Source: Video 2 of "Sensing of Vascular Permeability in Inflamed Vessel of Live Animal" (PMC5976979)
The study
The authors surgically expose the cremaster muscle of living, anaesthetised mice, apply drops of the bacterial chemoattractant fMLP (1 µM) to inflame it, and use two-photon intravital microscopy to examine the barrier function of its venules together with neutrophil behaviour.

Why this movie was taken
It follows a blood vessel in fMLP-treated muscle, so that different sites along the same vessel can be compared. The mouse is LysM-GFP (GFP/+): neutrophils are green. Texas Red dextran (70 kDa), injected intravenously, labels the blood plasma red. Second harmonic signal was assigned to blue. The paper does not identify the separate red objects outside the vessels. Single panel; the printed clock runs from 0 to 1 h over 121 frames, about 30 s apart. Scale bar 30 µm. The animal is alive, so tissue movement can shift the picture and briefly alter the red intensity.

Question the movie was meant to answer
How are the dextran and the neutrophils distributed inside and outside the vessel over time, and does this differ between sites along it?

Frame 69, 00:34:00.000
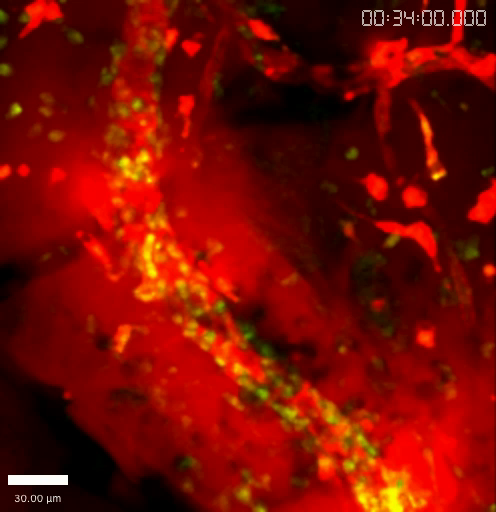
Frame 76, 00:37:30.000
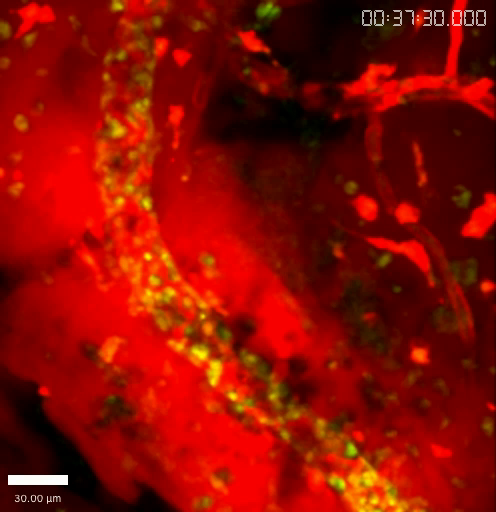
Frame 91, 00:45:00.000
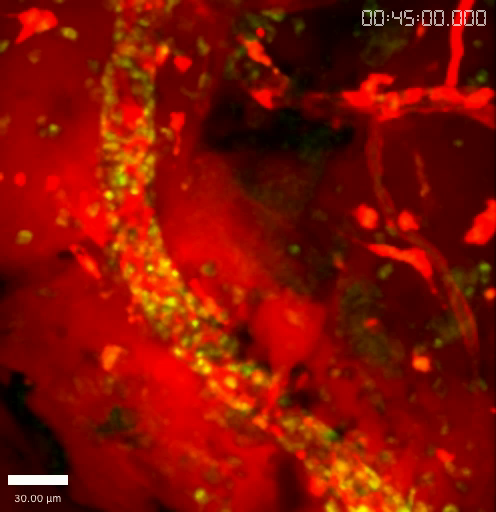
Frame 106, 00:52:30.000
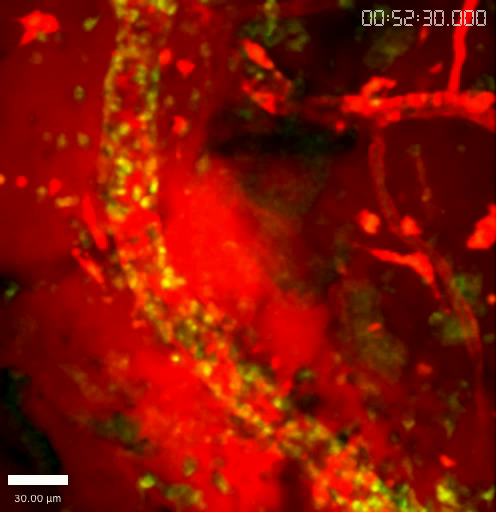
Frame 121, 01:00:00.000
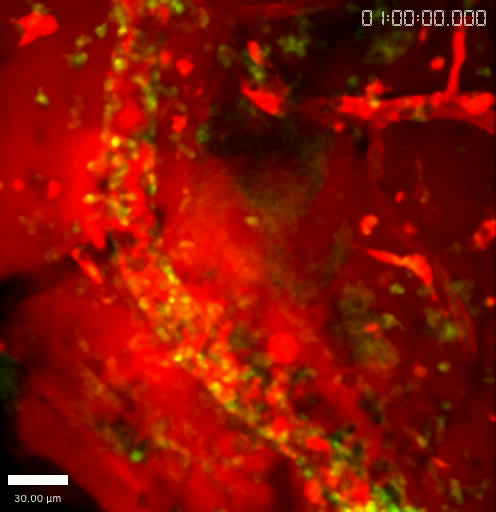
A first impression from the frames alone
The same short stretch of venule leaks, clears and leaks again about 25 min later. Seen: a dextran cloud appears on the outer side above the bend at 34:00, persists and enlarges to about 41:00, has faded by 47:30, and a fresh cloud appears at nearly the same place at 1:00:00. Known: venular leak occurs at discrete endothelial gaps that can reseal within minutes. Inference: the stretch may be a structurally weak site (pericyte gap, thin basement membrane, primed junctions) that reopens, rather than leak sites being chosen at random. A returning depth or the same tissue pocket refilling could mimic recurrence.

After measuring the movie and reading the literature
Same vessel stretch leaks twice, as already reported
In an inflamed mouse muscle venule, dye leaks out beside one stretch of wall, largely fades, and leaks out again there about 25 minutes after the first onset, but repeats at the same place are no commoner along this vessel than chance would give, and the source paper already reports repeat leakage at another site in this movie.

The chance test came out against the proposed meaning, so it comes first. If one weak site keeps reopening, bursts should return to earlier places more than random bursts would. A detector that recovers both pulses in question found 16 sharp rises on the outer wall and 20 on the inner wall. Repeats within 25 µm were 8 of 16 and 8 of 20, against about 7 and 10 expected (p 0.33 and 0.97); at 10 µm, 4 of 16 and 6 of 20 (p 0.72 and 0.75). With so few events this cannot exclude a weak site, but gives no support for one.

The recurrence itself is real, at one stretch of one vessel. The cloud appears sharply on the outer side above the bend at 34:00. It does not simply grow until 41:00: it weakens until 40:30 and partly rebounds at about 42:00. The core drops from 214 to 162 in one frame after 46:00, while the mid-wall takes 2.5 min; landmarks stay in place. Haze remains well above the level before the leak, so clearing is partial. From about 57:00 the outer side brightens again and a burst is seen at 59:30, for two frames only.

Whether the place is identical depends on how it is measured. By image row the peak moves 20-25 µm; by position along the wall, centroids differ by 0-10 µm under four registrations. The stretches overlap; a shift is not established. Both clouds end at the same tissue boundary, so one pocket refilled from different exits remains possible. Local movement of about 11 µm accompanied the last ramp, but position had returned by the last frame with red still higher. Distant left tissue also rose, so the change was not confined to a point.

Seen: repeated brightening and fading beside the wall. Untested: gaps, resealing, pericytes, basement membrane, junctions and depth.

In the one other movie, a stretch of lower wall leaks at 6:00 and again at 22:00 with a return to near zero between, plotted in the paper's Figure 1c.

The source paper already reports two leaks at a consistent point in this movie (section 3.2, Figure 3), at a different, inner site. What is left is a second stretch, partly within and bordering the S1 area described as not leaking and plotted only from 44 min (Figure 2). That is a modest caution about the S1/S2 contrast, not a new phenomenon.

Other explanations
1. Structurally weak or primed stretch that reopens (about 0.2). For: arc-length centroids agree within 0-10 µm; Video 1 repeats. Against: repeats no commoner than chance. Cause untested: no pericyte, basement-membrane or VE-cadherin label.
2. Same tissue pocket filled from different or deeper exits (about 0.3 as a contribution, overlaps with the best explanation). For: both clouds stop at the same sharp boundary near 88 µm along the wall, and a patch lay on the opposite wall at first onset. Needs z-stacks; cannot be run.
3. Movement or depth shift (about 0.12 for the last pulse, 0.05 for the clearing). For: local landmarks moved by about 23 px (dots 16 to 38 and back to 15) between f116 and f121. Against: by f121 the dots were back at their f116 position, with red 47-67 units higher in three boxes; stretch mean also higher under all 4 registrations (176 to 206). Whole-field displacement did not predict red spread at lags 0-2 (rho 0.09-0.16, p 0.08-0.33). At lag -3 p was 0.04, uncorrected, and runs in the wrong order for a cause.
4. Global gain or dose change (under 0.05): while the outer side rose at f120-121, the inner box at the same level stayed at 189-192. The distant left tissue did rise, 144 to 168, and the lower inner box 209 to 227, so the change is not confined to one point.

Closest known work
Nearest: PMC5976979 (opened, source): two leaks at a consistent site in this movie, 5 min apart. What is left as new is only another stretch, earlier in time, partly in the area called non-leaking.
PMC6456621 (opened, passages; same group): neutrophils reuse exit hotspots, one or two per 100 µm, also with fMLP; concerns cells, not repeated plasma leaks.
PMC9827561 (opened, passages): ICAM-1 heterogeneity sets hotspots, which limit leakage; no repeat leak seen in the passages read.
PMC4737874 (opened, passages): RhoA-dependent pore closure limits leakage; notes leak sites often differ from neutrophil sites.
PMC6048163 (opened, passages): focal 70 kDa leak sites with time courses after VEGFA; no same-site re-leak seen.
PMC7190919 (opened, passages): leakage and neutrophil reverse migration; not recurrence.

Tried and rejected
A 20-25 µm shift between the two onsets: seen by image row, not by arc-length centroid (0-10 µm), so withdrawn as a claim. Repeats above chance: 4 comparisons, none significant. Alternation of inner and outer clouds: rho -0.04 to -0.26 in levels, not significant. Tissue jolts as a trigger: not significant at lags 0-2. Focus jump at the 46:00-46:30 clearing: not supported by landmarks. Duplicate frames: none. Seven literature searches found nothing closer than the source paper; openly licensed papers only.

